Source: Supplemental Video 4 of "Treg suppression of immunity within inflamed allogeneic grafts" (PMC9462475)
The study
The authors use two-photon intravital microscopy in anaesthetised mice to study how regulatory T cells (Tregs) and effector T cells (Teffs) behave in transplanted allogeneic islets. Recipients are splenectomised LTβR-/- mice, which lack secondary lymphoid organs, carrying CD11c-YFP bone marrow. BALB/c islets are placed under the kidney capsule; 5 days later Teffs (from CFP mice) and wild-type CD73 Tregs (Foxp3-RFP, eGFP) are transferred.

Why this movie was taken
It is a zoomed-in example of the cells in the graft on day 4 after cell transfer. Shapes are software-generated surfaces, not raw fluorescence: blue, CD11c+ antigen-presenting cells (APCs); green, Tregs; red, Teffs. Two panels show the same video: top, Tregs and APCs only; bottom, Tregs, APCs and Teffs. Islets and vessels are not shown. Stacks were acquired every 30 s for about 30 min; a clock in minutes is printed. Scale bar 10 µm. The file opens with a text title card.

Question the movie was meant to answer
How do the three cell types move, and which touch each other, when and for how long?

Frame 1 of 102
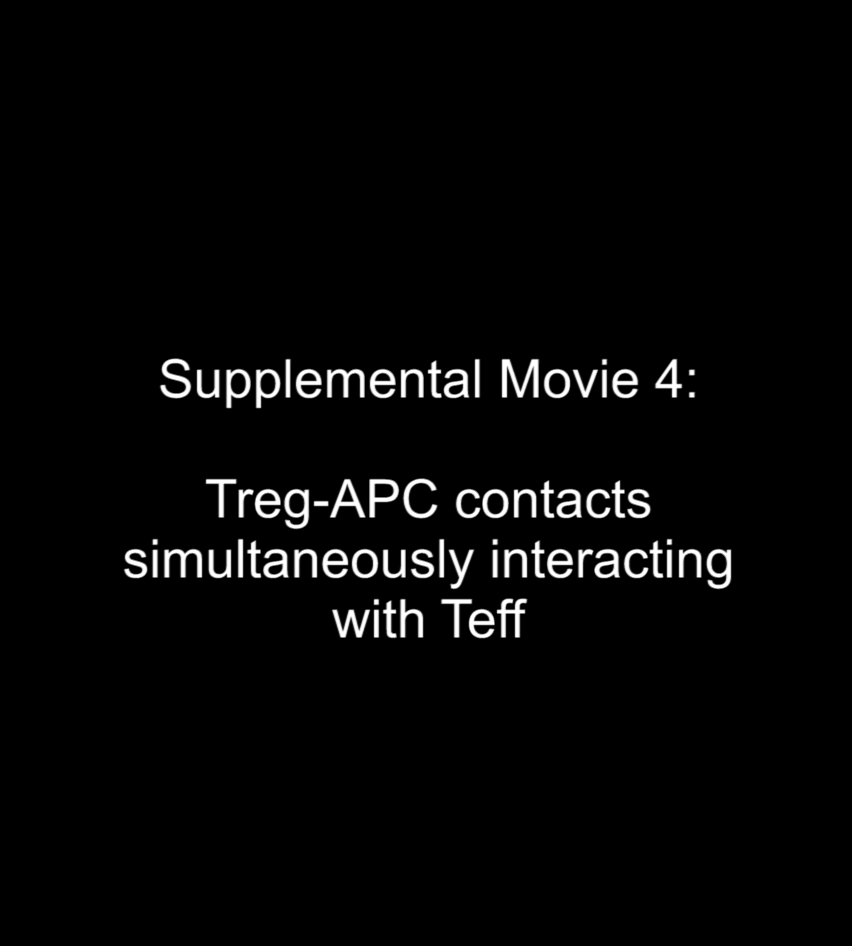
An allogeneic islet graft under the kidney capsule is the meeting place for three immune cell types: host CD11c+ APCs, transferred Tregs and transferred Teffs. The recipient has no spleen and, lacking LTβR, no lymph nodes, so any antigen-driven encounter between these cells probably has to happen in the graft itself. The YFP-marked APCs derive from recipient marrow, so they would show BALB/c antigen to T cells mainly as processed peptide, or as donor MHC picked up from islet cells.

In other settings, Teffs crawl at several micrometres per minute and slow or stop when their receptor engages antigen on an APC. Tregs can occupy the same APC, strip CD80/CD86 from it with CTLA-4, consume IL-2 and, through CD73, convert AMP to adenosine, which restrains nearby Teffs. Adenosine acts over short range, so a Treg and a Teff sharing one APC would be well placed for suppression.

The movie asks whether such sharing occurs on day 4 after transfer, and for how long. Surfaces that touch will show proximity, not signalling. No cell is visible yet: this frame is only a title card announcing Treg-APC contacts that also involve Teffs, which is the authors' reading and still has to be checked.

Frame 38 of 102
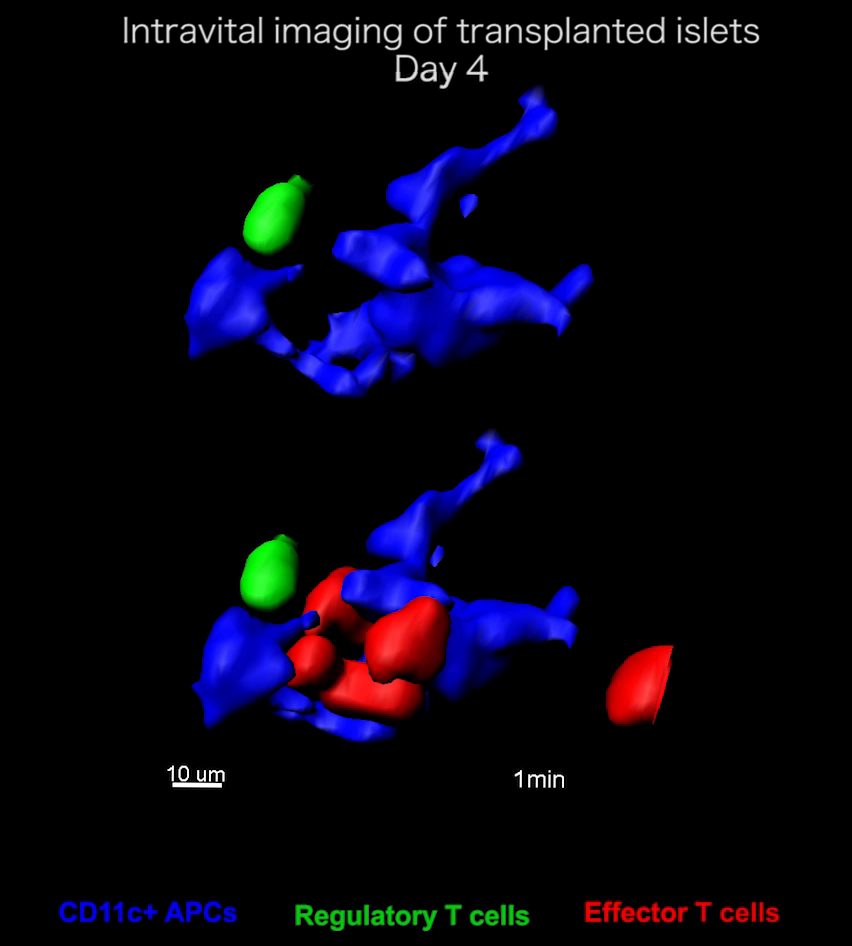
At 1 min, the Teffs are already gathered around the graft APCs, while the only Treg sits at the edge of the group. Four Teff bodies fill the pocket between a compact APC and a larger, branched APC mass, and several abut APC surfaces. Such crowding fits Teffs held by antigen on APCs, but shared chemokine cues or confinement by unseen islet tissue and vessels could also produce it. A fifth Teff lies apart, cut off by the volume's edge.

The APCs extend processes tens of micrometres long, giving T cells a large surface to scan; the branched mass may be several cells merged by the surface rendering.

The Treg is oval, about 16 µm long, with a small projection on the end facing away from the compact APC. A gap of about 2 µm still separates the two, so contact is not yet established. That APC also abuts a Teff, making it a candidate for sharing. One time point cannot reveal speed or contact duration.

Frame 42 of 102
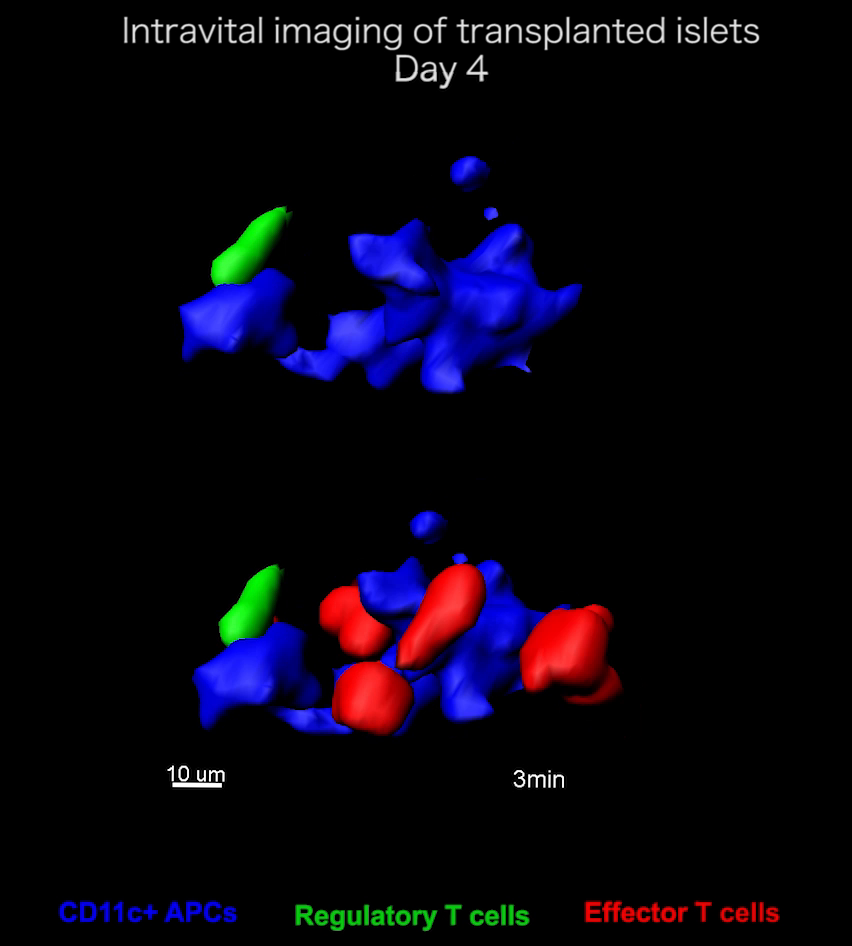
The Treg closes the gap: its broad end meets the compact APC's edge in projection by 2 min and overlaps it by 3 min, with its tapered end trailing away. Its body has stretched from about 16 to 20 µm and its centre has shifted about 4 µm/min. This fits a crawling T cell with leading front and trailing uropod, so the contact is probably an arrival or a scan rather than a settled synapse.

The Teffs are not frozen either. The outlying Teff travels roughly 7 µm/min to the edge of the branched APC mass, while another elongates along that mass. At 2 min the small Teff beside the compact APC has APC surface both in front and behind, so it probably touches that APC, but by 3 min it is no longer seen there. A Teff sliver shows beside the Treg-APC junction at both times, so sharing is possible but mostly hidden.

The APC mass loses its long process, leaving fragments. Retraction is possible, but dimming below the surface threshold could break it up too, so Teff release from that process cannot be inferred.

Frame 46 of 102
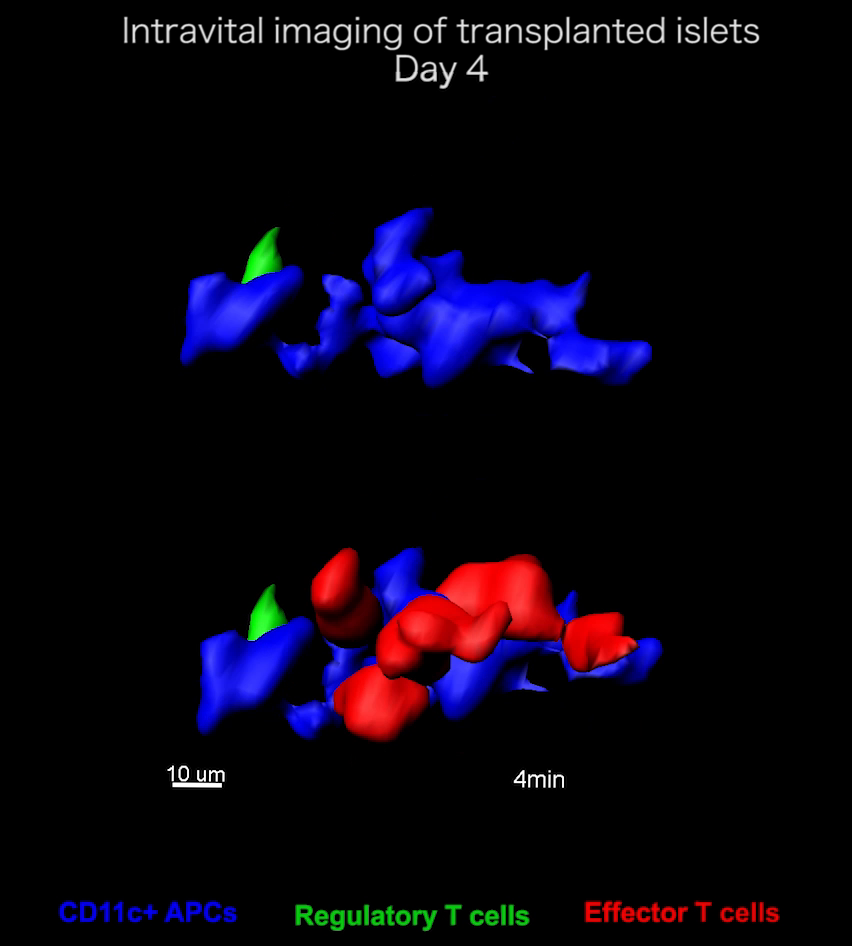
The Treg keeps its contact with the compact APC through the 4-min mark and appears to slide along it rather than anchoring at one spot. Its contact end shifts about 7 µm along the APC border, while the visible body shortens from about 20 to 11 µm. Part of the Treg probably lies behind the APC, so the shortening need not be true rounding. The APC also changes shape, its shoulder lengthening beside the Treg, which fits mutual membrane scanning, though the APC could be moving independently.

Teff behaviour is mixed. The rounded Teff at the base of the cluster barely moves, as expected of an antigen-arrested cell, while neighbours over the branched mass spread and send out projections. Another Teff appears below the cluster, then is gone again, too briefly to judge. The Teff in the pocket now nears the compact APC's shoulder, making it the best candidate for sharing that APC with the Treg, but overlap in depth could mimic contact. The earlier sliver is no longer visible.

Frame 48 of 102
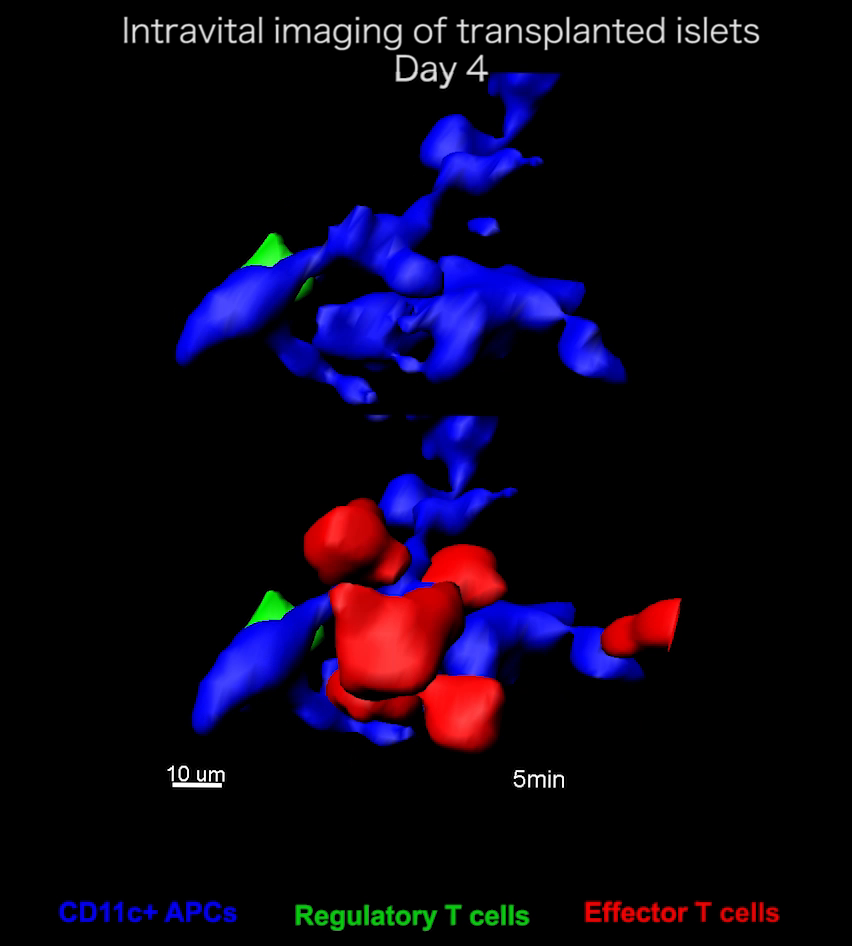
The Treg still sits on the compact APC at 5 min, two to three minutes after first contact, and now shows on both sides of it: a tip above and a sliver beneath the APC's lengthened arm. This supports the earlier suspicion that its shortening was mostly concealment behind the APC. The Treg is probably crawling across that face.

The APC arm now joins the neighbouring mass, and an APC chain more than 30 µm long reappears. That is too fast for dendrite growth, so surface thresholding or a shift in imaged depth is likelier, and the process lost at 3 min need not have retracted.

Teffs reorganise around this network. A Teff surface over 20 µm wide, probably several merged cells, abuts the arm within a few micrometres of the Treg sliver in projection. This strengthens the case for APC sharing, though depth is unresolved. The outlying Teff shifts outward while still overlapping an APC, suggesting a mobile scan. Other Teff identities are uncertain, so arrest of the basal Teff cannot be confirmed.

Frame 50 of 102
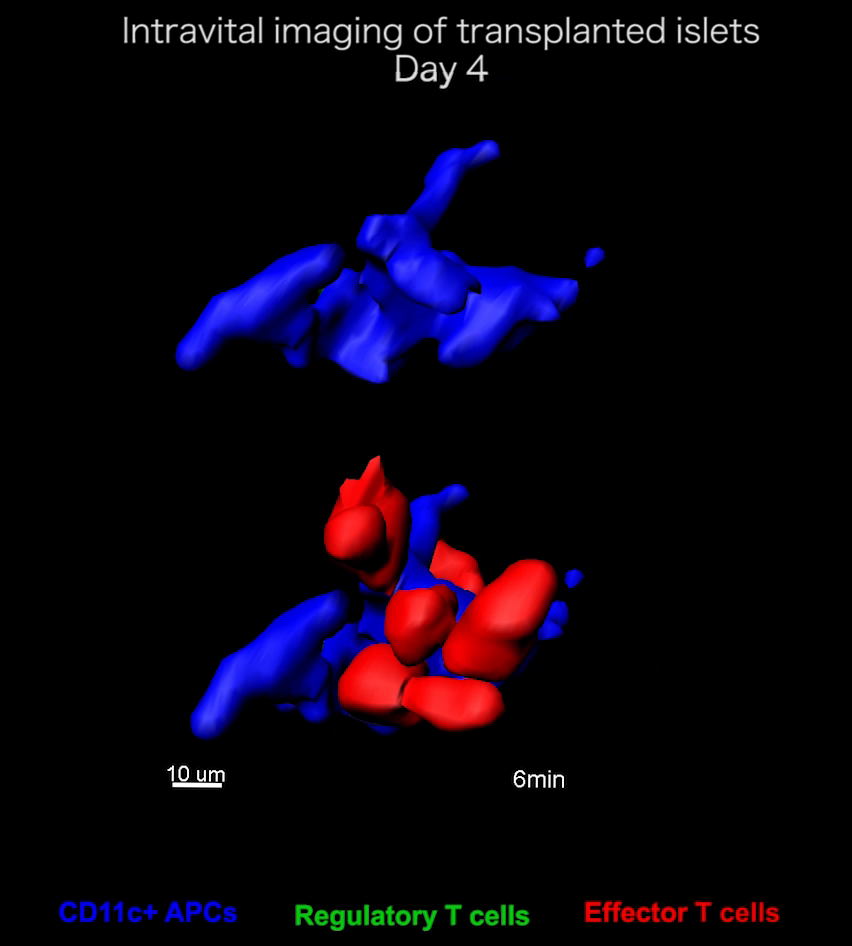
The Treg all but drops out of view by 6 min, leaving only a faint trace at the underside of the compact APC's arm, near its 5-min position. That trace favours a Treg that has slipped behind the APC over one that has detached. The upper APC chain and the outlying Teff vanish in the same interval, so a shift in imaged depth could contribute. Its clear contact with this APC spans about 3 to 5 min so far, and cannot be called finished.

The compact APC's arm is again separate from the neighbouring mass, which suggests that the 5-min link was not a lasting junction. The nearest Teffs now lie several micrometres from the arm, weakening the case for sustained APC sharing.

Teffs remain concentrated on the branched APC mass. The broad Teff surface gives way to smaller bodies, supporting its reading as merged cells. An elongated Teff surface, probably two cells, now covers the mass's outer side; the outlier would have needed nearly 30 µm/min to get there, so other Teffs more likely account for it.

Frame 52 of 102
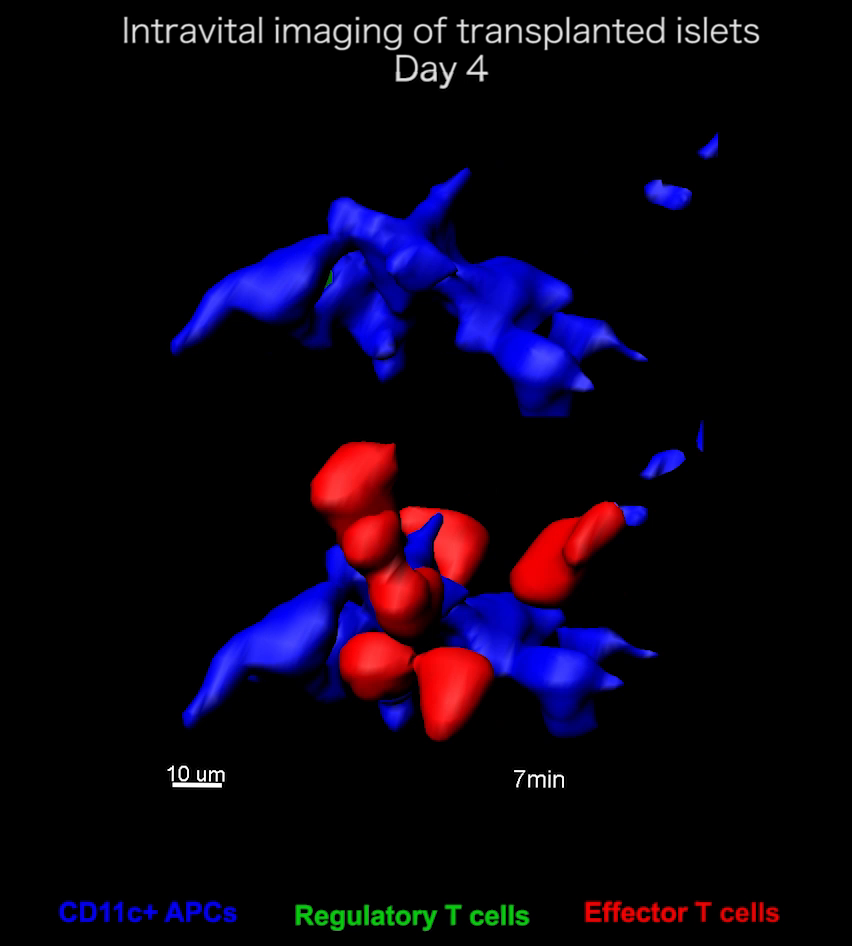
The Treg has not left the compact APC: a sliver reappears at 7 min beneath that APC's arm, where its trace lay at 6 min. If this is the same cell, it has been concealed rather than gone, and the association spans about 4 min. Whether the membranes touched throughout is unknown, but a Treg staying on one APC is better placed to strip costimulatory ligands than one passing by.

The APC arm again meets the neighbouring mass, so this junction comes and goes, through flexing processes or flickering surfaces. The rounded basal Teff lies within a few micrometres of the Treg's position in projection, reviving the case for a shared neighbourhood.

That Teff shifts about 3–4 µm, roughly in step with the APCs, which is consistent with arrest, while its partner turns and tapers almost in place. The Teff pair on the outer side now sits roughly 18 µm away; either it detached very fast or other Teffs entered view, as outer APC lobes also changed abruptly.

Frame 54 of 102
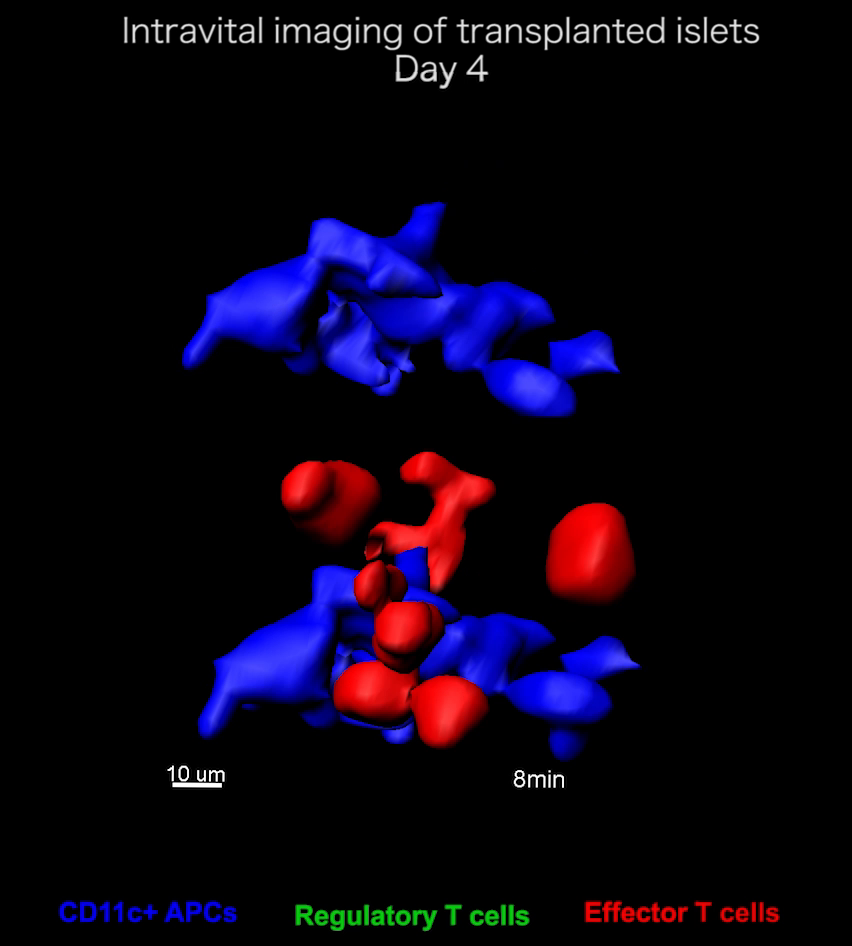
Teffs now divide into those that stay with the APC network and those that separate from it. By 8 min the basal Teff pair has shifted 3–6 µm, but nearby APCs move by a similar amount in the same direction. Much of this is therefore probably shared tissue motion, and the pair's small displacement relative to the APCs strengthens the case for antigen-held arrest.

Above them, the Teff column breaks up: two bodies now lie apart from it, with several micrometres of open space. Behind the upper APC process, the Teff surface becomes branched and about 28 µm long. It could be a Teff extending projections around the process, but merged cells are likelier. The outer Teff pair gives way to one rounded body clear of the APCs, consistent with release, though one cell could be hidden.

The Treg is again out of sight. Its visible association still spans 3 to 7 min, and because concealment explained the earlier gap, this does not establish departure.

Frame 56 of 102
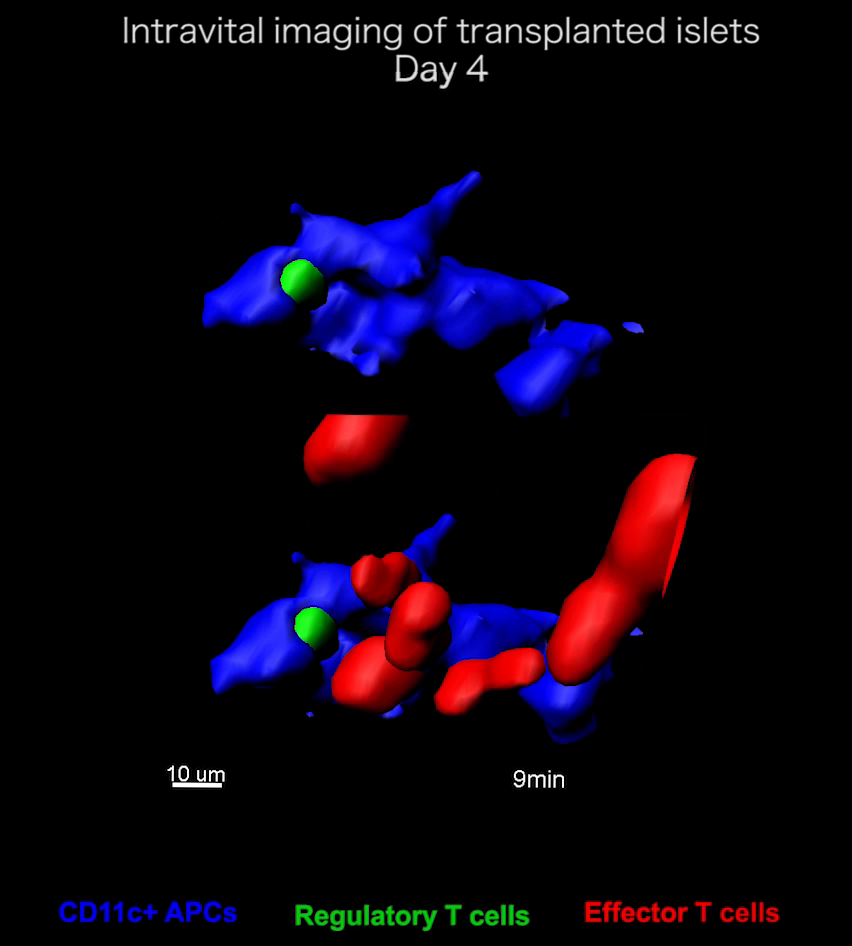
The Treg is back on the compact APC at 9 min, exposed on its visible face at the angle between the APC's body and the arm. If this is the same cell, 8 min was another concealment and the association spans about six minutes, well beyond a brief touch, though continuous contact is unproven. Its visible part is round and about 8 µm wide, fitting a slowed Treg nestled against APC membrane, or just one end of a cell still partly hidden.

The basal Teff stays in the cluster, its edge roughly 5 µm from the Treg in projection. Such proximity would suit local suppression, but no Treg–Teff touch is visible.

Other Teffs remain mobile. The upper pair's surface shifts about 10 µm away from the APCs, and the basal partner probably stretches toward the outer APC lobe, unless two cells have merged. The outer Teff surface, about 50 µm long and probably at least two cells, now overlaps that lobe, which weakens the earlier reading of lasting release.

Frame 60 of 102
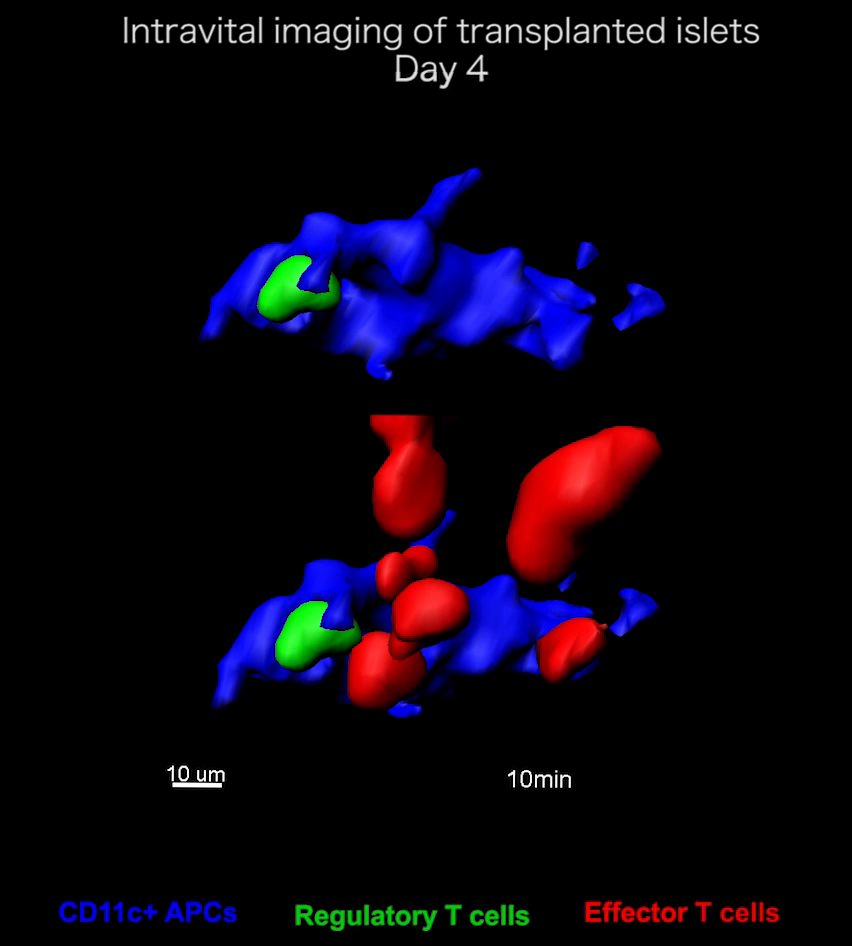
The Treg is now nestled into the compact APC, extending across its surface while an APC process folds over its front. Its visible length doubles to about 16 µm by the 10-min mark, so the small round profile at 9 min was probably mostly concealment rather than rounding. With APC surface both behind and in front of it, true contact is more likely than chance overlap. If this is the same cell, the association lasts about seven minutes.

The Treg's free end now meets the basal Teff's edge in projection, closing the earlier gap. This is the strongest candidate so far for a Treg–Teff–APC cluster, though depth is unresolved. The basal Teff shifts only about 2 µm, as expected if it is held there.

The long outer Teff surface separates: one rounded Teff sits on the outer APC lobe. The elongated basal partner is no longer distinguishable. Two other large Teff surfaces then extend toward the network by over 10 µm, consistent with recruitment, but merged cells or depth changes could exaggerate their speed.

